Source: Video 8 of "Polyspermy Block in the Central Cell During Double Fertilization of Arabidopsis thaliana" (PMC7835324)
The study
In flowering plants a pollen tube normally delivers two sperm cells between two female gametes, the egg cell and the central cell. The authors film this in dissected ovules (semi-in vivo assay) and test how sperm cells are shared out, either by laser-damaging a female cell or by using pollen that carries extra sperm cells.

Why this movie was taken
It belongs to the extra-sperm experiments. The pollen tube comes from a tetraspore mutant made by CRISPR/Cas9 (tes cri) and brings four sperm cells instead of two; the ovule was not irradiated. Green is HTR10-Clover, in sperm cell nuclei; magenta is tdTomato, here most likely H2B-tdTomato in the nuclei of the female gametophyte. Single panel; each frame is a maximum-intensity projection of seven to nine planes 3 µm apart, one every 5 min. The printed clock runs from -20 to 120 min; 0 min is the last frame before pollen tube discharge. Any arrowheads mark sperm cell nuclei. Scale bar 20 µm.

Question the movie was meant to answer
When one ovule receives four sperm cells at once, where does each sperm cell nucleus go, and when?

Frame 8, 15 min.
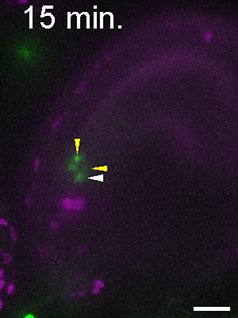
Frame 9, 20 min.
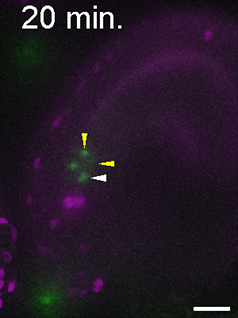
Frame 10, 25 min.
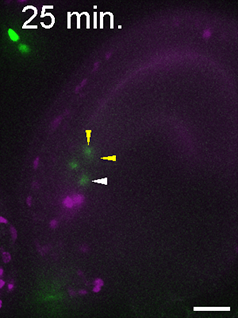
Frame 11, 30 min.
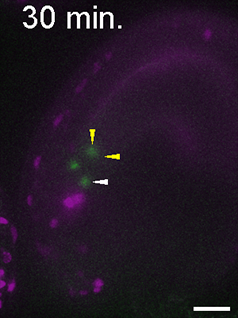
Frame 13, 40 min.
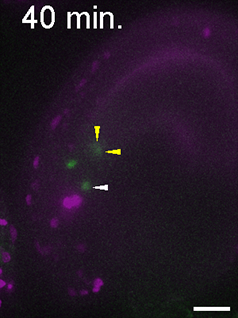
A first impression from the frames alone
Unequal sharing: probably three sperm nuclei to the central cell and one to the egg. Frames: two lasting destinations form. One nucleus settles near the micropylar pair. The deep site gains a diffuse group and then the late nucleus. No exchange follows up to 120 min. Inference: the central cell tolerates extra sperm and the egg does not. The deep count of three depends on an unresolved nucleus, and the colour code in the movie's legend assigns the two sites the other way round from the anatomy.

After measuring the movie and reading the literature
Three sperm nuclei deep, one by the egg
In one Arabidopsis ovule given four sperm cells, one sperm nucleus stayed by the egg and at least two, probably three, ended up in the central cell, the last about half an hour later; the source paper already reports this event.

The test that matters most failed. The claim needs four sperm nuclei to be placed, and only three can be resolved after discharge. The second yellow arrowhead points at faint diffuse light, and fits with an added spot find no stable focus. The same kind of fit recovered known nuclei in Video 7 in 6 of 6 trials. A fourth nucleus may be dispersed in the deep haze, but it is not seen.

What is seen, in this one ovule, is plain. One nucleus moves deep and spreads out. One settles beside the two bright magenta nuclei and fades there to 120 min. One waits, compact, until about 40 min, then travels to the deep haze and merges by 75-80 min. Nothing is exchanged afterwards. So two resolved nuclei end deep and one at the egg. That three are deep is an inference, about 80%, leaning on the authors' own scoring.

Integrated light does not settle it. The deep-to-egg ratio rises, but the value depends on aperture, much of the rise is fading at the egg site, and deep light at 75 min is no higher than at 35 min.

The site names follow anatomy. Figure 3B outlines the central cell nucleus deep and the egg nucleus beside the magenta pair. The legends of Videos 6, 7 and 8 state the opposite colours, yet in all three the yellow-marked nucleus is the deep one. Video 4's legend is consistent with its frames. The first reader was right that the colour code is reversed.

The pattern is not a rule. Video 7, the only other four-sperm movie, has one nucleus in each female cell and two stranded. Among the two-sperm movies, only Video 5, with an irradiated egg, has two in the central cell. No movie opened has two at the egg. One ovule cannot show that the egg refuses extra sperm, and no movie here tests a mechanism; fusion itself is read from movement.

The source paper reports all of it. Figure 3B is this ovule, and the text gives 6 of 14 four-sperm ovules with central cell polyspermy, 2 of 10 polyspermic central cells with three sperm, and no egg polyspermy. Earlier ploidy work by Scott et al., cited there and in a review, agrees. Egg polyspermy is known from other assays. Nothing biological is new; a caption error and an unresolved nucleus remain.

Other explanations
(a) Two deep, one at the egg, fourth lost in the projection, out of the 7-9 planes or left diffuse: about 15%. For: control-backed failure to find it, no net light gain. Against: haze width and the authors' count.
(b) Two nuclei at the low site: about 3%. Against: one compact focus, sigma 3.2-4 px, fitted light 4,400-6,600 against 3,100-5,100 for the late nucleus; the somewhat higher light at the low site is mildly for it.
(c) Deep site is the egg, legend right: under 2%. Against: Figure 3B outlines and the same legend conflict in Videos 6 and 7.
(d) Late nucleus drifts near the central cell nucleus without fusing: about 5%. Against: directed path and loss of compact form, while the two stranded nuclei of Video 7 stay in place and compact to the last frame. No membrane marker, so not excluded.
(e) Bleaching or focus alone: under 3% for the tracks, since they are movements; but either may contribute to the light changes, which is why these are not used as a count.

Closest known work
Nearest, opened: PMC7835324 (the source): same ovule, count, order and conclusion. Nothing biological is left as new; what remains is the reversed legend colours and the unresolved fourth nucleus. PMC7616914 (opened, passages): review stating that the central cell has no or a less strict block than the egg. PMC7004562 (opened, passages): egg polyspermy can occur without central cell polyspermy, with two pollen donors; the opposite sharing. Scott et al. 2008 (not opened; cited): tes pollen, ploidy evidence for extra sperm in the central cell and not the egg. PMC5647324 (abstract only): triparental plants, so the egg block is not absolute.

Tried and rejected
Counting nuclei by integrated light: ratio depends several-fold on aperture and deep light shows no net gain from 35 to 75 min. Locating the fourth nucleus by fits: negative, with a working positive control. Comparing persistence of Clover with Video 7's central cell (peak 85, 59, 40, then below threshold): different ovule and display scaling, not used. Not possible here: original stacks, cell-specific markers, seed ploidy.

